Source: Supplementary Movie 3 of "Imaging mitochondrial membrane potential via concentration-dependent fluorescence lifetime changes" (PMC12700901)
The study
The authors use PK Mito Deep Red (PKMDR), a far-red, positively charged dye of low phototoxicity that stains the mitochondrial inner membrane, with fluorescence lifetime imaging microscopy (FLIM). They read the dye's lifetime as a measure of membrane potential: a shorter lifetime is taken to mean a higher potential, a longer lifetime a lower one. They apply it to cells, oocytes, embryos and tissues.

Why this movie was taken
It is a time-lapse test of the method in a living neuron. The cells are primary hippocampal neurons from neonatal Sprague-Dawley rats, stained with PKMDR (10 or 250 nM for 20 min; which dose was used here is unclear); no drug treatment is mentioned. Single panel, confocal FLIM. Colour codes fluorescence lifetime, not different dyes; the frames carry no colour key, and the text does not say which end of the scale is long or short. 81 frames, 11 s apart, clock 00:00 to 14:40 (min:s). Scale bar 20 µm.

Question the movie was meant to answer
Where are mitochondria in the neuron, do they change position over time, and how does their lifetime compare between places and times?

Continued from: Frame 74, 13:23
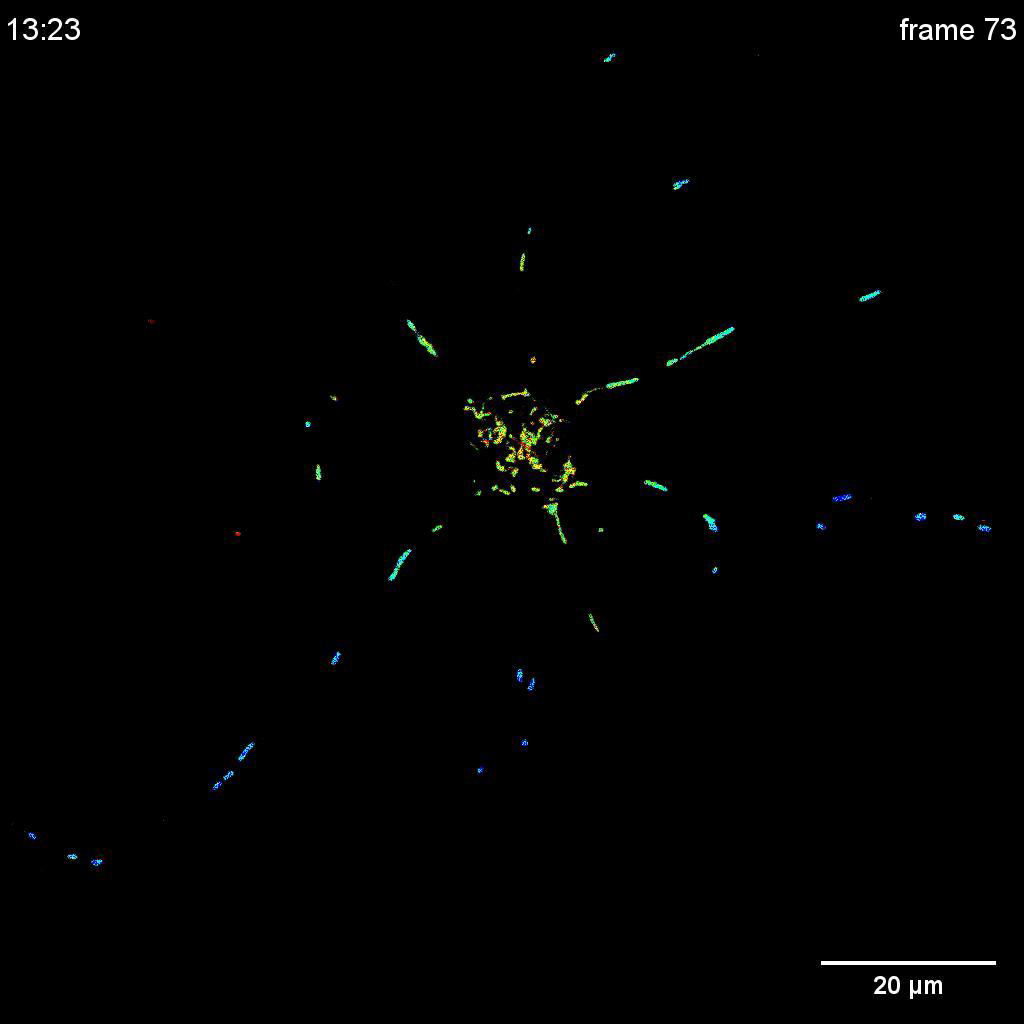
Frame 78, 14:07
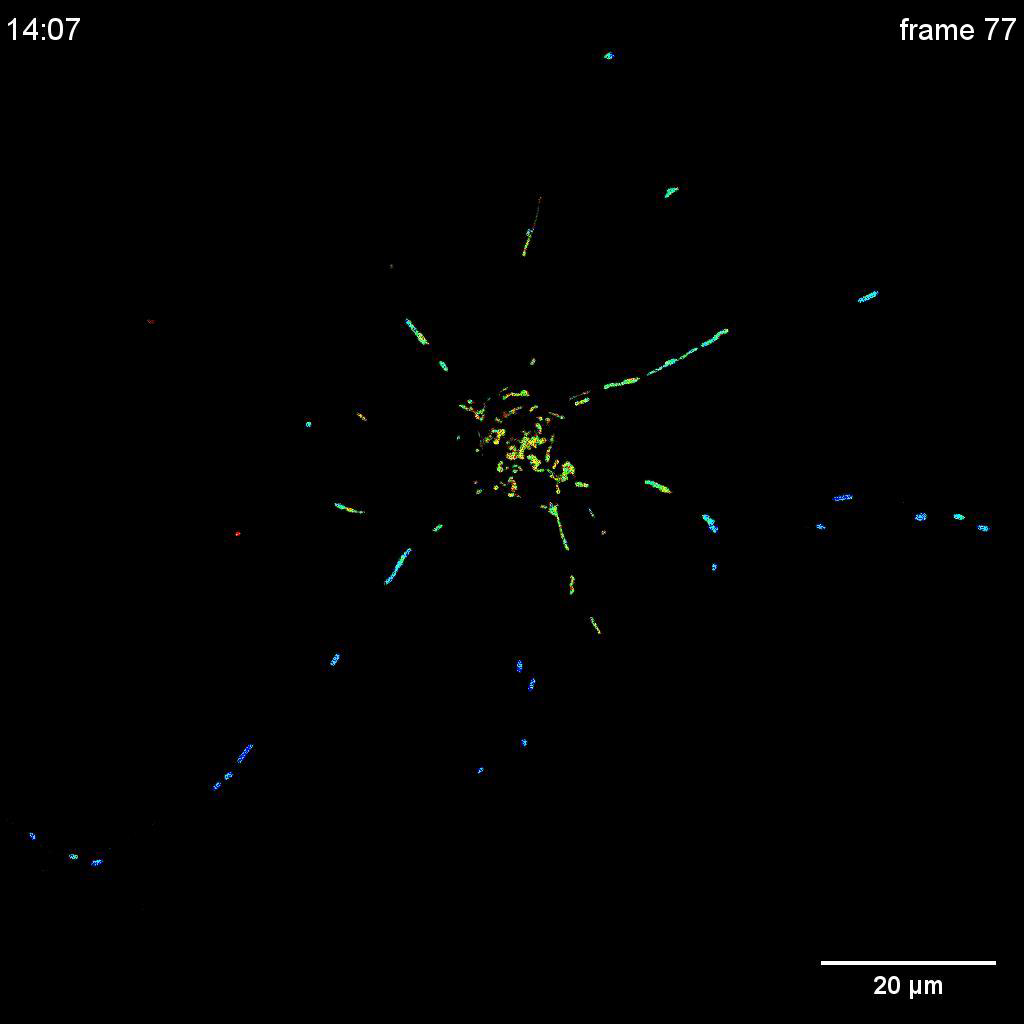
The neuron now moves a mitochondrion that had stayed docked since the start. Joined to the soma-like traveller that reached it, this mitochondrion leaves its place after 13:23 and is about 5 µm nearer the soma by 14:07, its two ends still differing in lifetime. Overlap or tethering therefore fits at least as well as fusion, and dynein probably pulls the pair.

In another neurite, a thin strand grows outward from a compact soma-like mitochondrion and past a small docked neighbour, the whole spanning about 6–7 µm. A motor, probably kinesin, may be drawing out a tubule, but a second thin mitochondrion like the one exported earlier in this neurite fits equally well.

From the thick proximal body, a soma-like mitochondrion emerges on its outer side by 13:45, about 4 µm out within 11 s, then slows. Another export reaches a docked mitochondrion by 14:07, making the combined body partly soma-like, through overlap or fusion. In the last 11 s, a separate traveller jumps about 4 µm toward the soma. The strand linking an export to a docked mitochondrion parts and lies beside the export, so it was probably a separate organelle. Most distal mitochondria stay docked, and the gradient persists.

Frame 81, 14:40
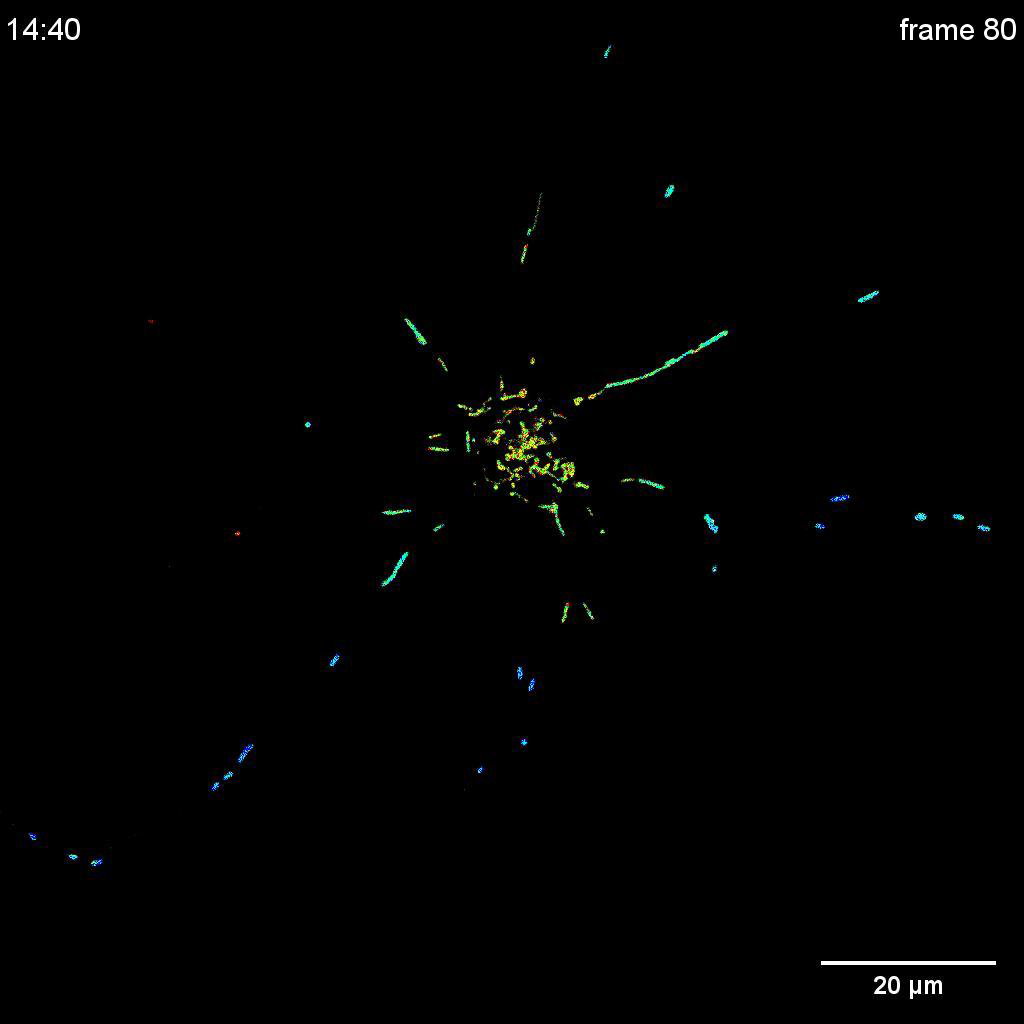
The neuron ends the movie still moving mitochondria both ways. A small soma-like mitochondrion runs about 8–9 µm toward the cell body (3–4 µm per frame until 14:29, then slowing), suggesting dynein, while another emerges from the soma close by. In a neighbouring neurite, the elongated mitochondrion with two lifetimes moves inward another 5.5 µm as one unit, and its lifetime evens out. That is among the better candidates for fusion, though close overlap remains possible.

Elsewhere, a soma-like piece separates inward from a docked mitochondrion, which keeps an intermediate lifetime, favouring overlap. The long neurite's gap closes only in the last frame, too late to test fusion. In the neurite with the thin strand, the compact mitochondrion shifts outward, then reappears apart from the strand on the soma side, so these are probably two organelles.

Most distal mitochondria stay docked, and the gradient persists to the end. This movie has no colour key, but in the paper's movie of isolated mitochondria given succinate and FCCP, lifetime moves over minutes to the distal-type end, then collapses to the soma-like end. If the scale is shared, the distal mitochondria are the more polarised.

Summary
The neuron keeps most distal mitochondria docked while moving a subset both ways between soma and neurites, probably with kinesin and dynein on microtubules. Which motor drives which direction is a guess: dendritic microtubules have mixed polarity (PMC12718633), and axon and dendrites are not marked here. Runs alternate with pauses and typically reach 0.3–0.6 µm/s, in the range reported for hippocampal axons (PMC4865487). One exported mitochondrion covers about 11 µm from 03:07 to 03:40, another about 12 µm up to 12:50; one reverses at 05:19. Docking can end: mitochondria fixed since the start leave for the soma after 11:11 and after 13:23.

Lifetime is graded from the first frame: somatic mitochondria lie near one end of the scale, proximal ones are mostly intermediate, and many distal ones lie near the other end. Exported mitochondria keep soma-like lifetimes for a minute or more among differing neighbours, so local surroundings do not quickly reset this signal. Many apparent joins soon come apart, favouring overlap or brief contact. If lifetime reports potential as the authors propose, the neuron holds mitochondria of different potential within one cytoplasm.

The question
The movie answers position and movement clearly, and lifetime partly. Mitochondria crowd the soma and line the neurites at 00:00; 03:07–03:40, 05:19–05:30 and 12:17–12:50 show transport, while comparing 00:00 with 14:40 shows most distal ones near their starting places. Lifetime differs by place throughout. Over time the gradient persists but narrows slightly. There is no colour key; however, in the paper's movie of isolated mitochondria given succinate and FCCP, lifetime moves over about ten minutes to the distal-type end, then collapses to the soma-like end. If both movies share a scale, distal mitochondria have the higher potential and the soma the lower (moderate confidence). Dye loading or membrane environment could still contribute, and no perturbation tests this in the neuron.

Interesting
1. Two proximal mitochondria, separate at 00:00, form one body from 02:56 that stays single to 14:40. Its ends still differ in lifetime at 05:19 but match from about 08:04. Electrically continuous inner membranes should equalise at once, so contact followed by later fusion is plausible (moderate confidence). Matrix photoactivatable GFP would test when contents mix.

2. A distal-type mitochondrion enters from beyond the field at 04:02, probably moves inward through the far-distal cluster, leaves it after 08:04 and lies about 10 µm nearer the soma by 14:40, its lifetime largely unchanged. Lifetime may travel with the organelle in both directions (fairly confident, though identity depends on tracking). Single-organelle tracking with calibrated lifetime, before and after FCCP, would separate potential from membrane composition or dye loading.

3. One far-distal mitochondrion turns almost soma-like at 06:47 without moving, while its touching neighbour changes little, and drifts most of the way back over about five minutes. This could be a local fall in potential with recovery, or an overlying organelle (moderate confidence in the change, low in its cause). Separately, most distal mitochondria drift toward the soma-like end by up to about a sixth of the soma–distal difference, perhaps slow dye equilibration or a light effect. An independent potential probe, with varied dose, staining time and illumination, would distinguish these.

